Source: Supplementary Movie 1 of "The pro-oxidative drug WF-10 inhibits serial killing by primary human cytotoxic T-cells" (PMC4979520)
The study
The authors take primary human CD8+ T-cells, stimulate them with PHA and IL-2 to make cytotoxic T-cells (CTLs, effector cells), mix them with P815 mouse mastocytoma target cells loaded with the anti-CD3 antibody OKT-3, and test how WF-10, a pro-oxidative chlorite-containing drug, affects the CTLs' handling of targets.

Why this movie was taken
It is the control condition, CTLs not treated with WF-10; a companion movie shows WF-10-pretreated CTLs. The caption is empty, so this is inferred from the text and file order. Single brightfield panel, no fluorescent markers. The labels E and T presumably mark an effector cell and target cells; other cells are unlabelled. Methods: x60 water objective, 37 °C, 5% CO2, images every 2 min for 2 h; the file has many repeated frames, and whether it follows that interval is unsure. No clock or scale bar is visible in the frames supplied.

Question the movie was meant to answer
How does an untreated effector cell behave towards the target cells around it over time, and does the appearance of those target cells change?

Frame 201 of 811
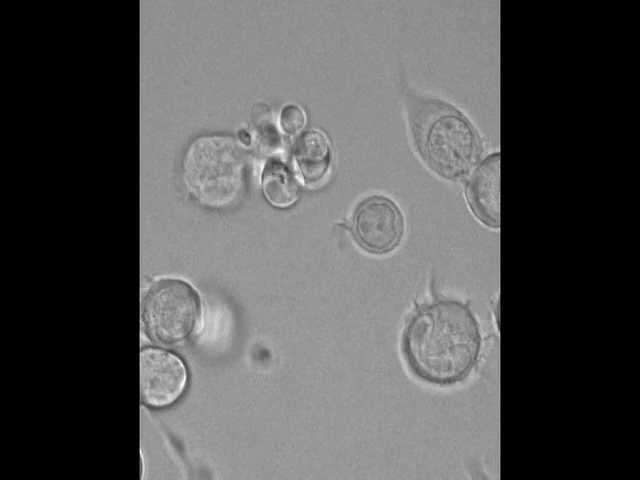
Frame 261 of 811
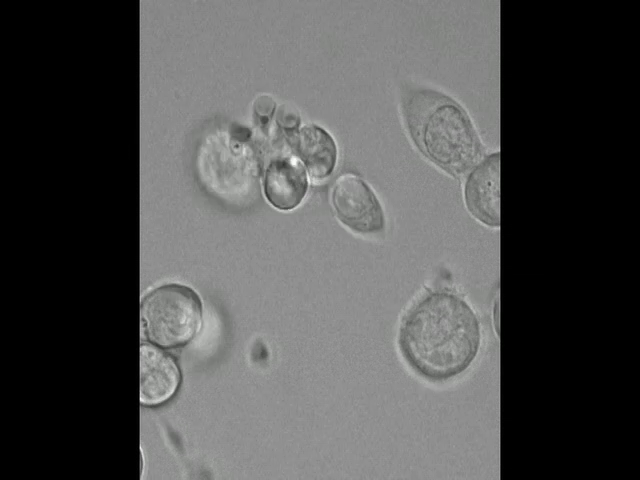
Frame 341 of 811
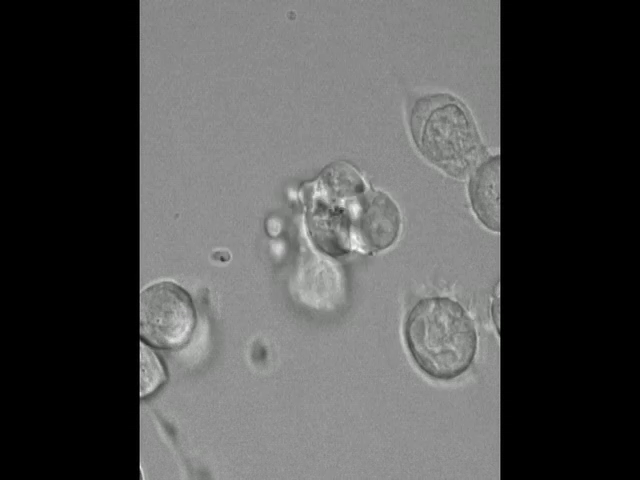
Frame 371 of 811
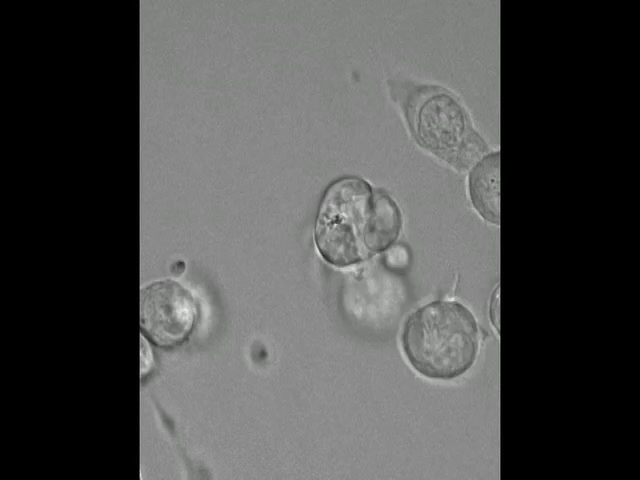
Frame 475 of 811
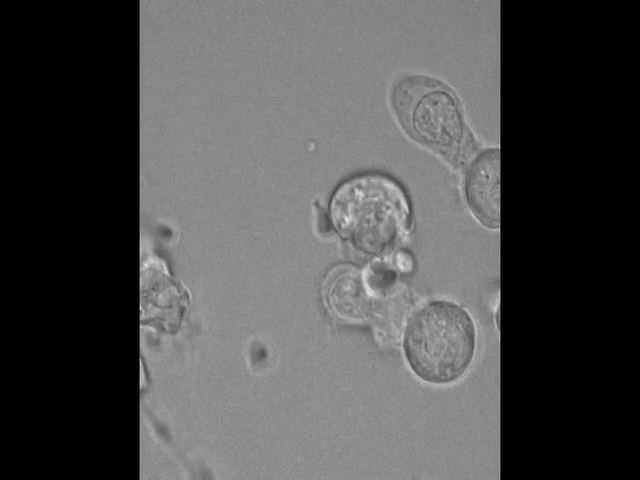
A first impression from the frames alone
Apoptotic-looking lobes collapse into one smooth cell-like body just after a second lymphocyte docks. Seen: two large separate lobes persist from about 139 to 325. They crowd together at 341-348 once the second cell is against them, and by 371-440 there is one smooth, sharply bounded body. Established: apoptotic blebbing usually proceeds to fragments or to secondary necrosis with swelling and loss of contrast. Here the outline stays sharp to 811. Inference: possibilities include relaxation of cortical contraction, osmotic swelling after a second perforin hit, mechanical gathering by the lymphocyte, or partial recovery of the target (anastasis-like). Rotation could also hide the lobes. The coincidence with docking is one event and does not show cause.

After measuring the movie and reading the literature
Merged corpse lobes cup a second lymphocyte
In the one dying target cell filmed here, what looks like the cell rounding back up is most likely two cells: two swollen lobes merge within a few minutes into a cap, and a small unlabelled lymphocyte-like cell sits in its hollow until the film ends.

This is one event in one movie, without markers and in one focal plane. Cause, membrane fusion and enclosure could not be tested, and my attempt to measure the cleft between the lobes failed on frames where two lobes are plainly visible.

The reader saw a lobed, dying P815 cell become one smooth cell-like body just after a second lymphocyte docked. By eye the merging is there; the smooth single cell is not.

The file holds about 82 distinct images, about 42 s apart if Fig 3b's clock is matched to the frames; Methods say 2 min and the supplement 1 min. There is no drift.

Two lobes stay separate to frame 327, touch at 337, lose their boundary at 347-357 and form one kidney-shaped body by 367-377. Dark granules from one lobe can be followed in the merged part to about 577, so that part is the corpse.

The second cell reaches the corpse at 251-281 and is not seen to leave. Of 46 images from 357 to 807, its outline or nuclear ring is readable in about 40; about six are weak or unclear, never more than two in a row. At 547-557 a crescent with two rim horns holds a paler cell with a nuclear ring. The ring is 39-42 px across in seven usable traces; the free cell's was 38-43 px. I did not measure P815 nuclei, so size alone is not decisive. The whole outline (78-87 px) is close to one intact P815 (74-76 px), which is why it passes for a healthy cell. Swelling is undecided: the cap is 2400-3470 px2, depending on how the inner cell is traced, against 2700-3200 for the lobes.

My reading, about 85% likely, is a two-cell composite. Target recovery is very unlikely. Two things speak against docking being needed for the merging: this corpse reshaped its lobes before contact (71-141), and the one companion-movie corpse, with a single CTL, formed a long smooth lobe and then became many-lobed again. Closure is open: complete outlines at 637-667 and 747 could be an end-on cup.

The paper shows the body unlabelled in three Fig 3b panels; the passages I read describe neither merging nor capping. The nearest paper opened, PMC3824662, shows killer cells inside living tumour cells. What is left as new is one unmarked example with a corpse as the wrapping body: a caution for reading target fate in brightfield.

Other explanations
Alternatives to a two-cell composite (15% together). Recovery of the target (anastasis-like), about 3%: the apparent nucleus is traced to the second cell and small blebs stay beside E; viability is untested. Ring is the target's own nucleus, or the second cell left unseen, about 12%: 6 of 46 images are unclear and P815 nuclear size is unmeasured, but no cell is seen leaving.
Variants within the composite. Overlap in depth without moulding, 15%: the kidney shape at 377-387 and horns at 547 argue for a real hollow, z is unresolved. Full internalisation, about 12%: a complete outline at 637-667 and 747 fits, but so does a cup seen end-on, and the cell is at the edge again at 787-807.
About the merging step. Bleb turnover unrelated to the second cell, about 50%: this corpse reshaped lobes at 71-141, before contact, and 1 of 1 companion corpse formed a long smooth lobe without one. Osmotic swelling after a second hit: undecided, cap area 2400-3470 against lobe sum 2700-3200 px2. Rotation hiding separate lobes, 8%: no two-lobe outline returns in 357-807, but the cleft measurement could not test this.

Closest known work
Nearest: PMC3824662 (opened, passages): killer cells, including CD8+ T cells, enter living MCF7 cells and die there by granzyme B. Same: a lymphocyte wrapped by a target. Differs: living host, internalisation shown with markers. Left as new: one unmarked example in which the wrapping body is a blebbing corpse, with closure unproved.
PMC9489212 (opened, passages): tumour cells inside tumour cells, outer cell often killed by T cells. Differs: the inner cell is a tumour cell.
PMC6490704 (opened, passages): cell-in-cell review; passages read give no capping by a dying target.
PMC8410835 (opened, passages): repeated CTL hits and recovery from sublethal damage; bears on the second-hit idea, no lobe fusion in the passages read.
PMC4979520 (opened, source).
Searches gave no closer match in titles and openings; older cine work on CTL-induced blebbing may lie outside the open set.

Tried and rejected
Cleft-depth measurement: failed its own known cases, so neither supports nor refutes merging. First free-cell contour fits used wrong seeds (first ten rows); refitted in a check. 'Fused lobe alone' fits at 377-387 jumped to the whole outline. Docked-cell fits at 347-357 and ring fits at 497, 647 and 767 took in other edges. Single-outline volumes not used, depth unknown. My earlier statement that projected area needs no swelling is withdrawn: it depended on an oversized inner trace. The left-edge dying cell is cut by the frame and has neighbours, so it is not usable as a control.

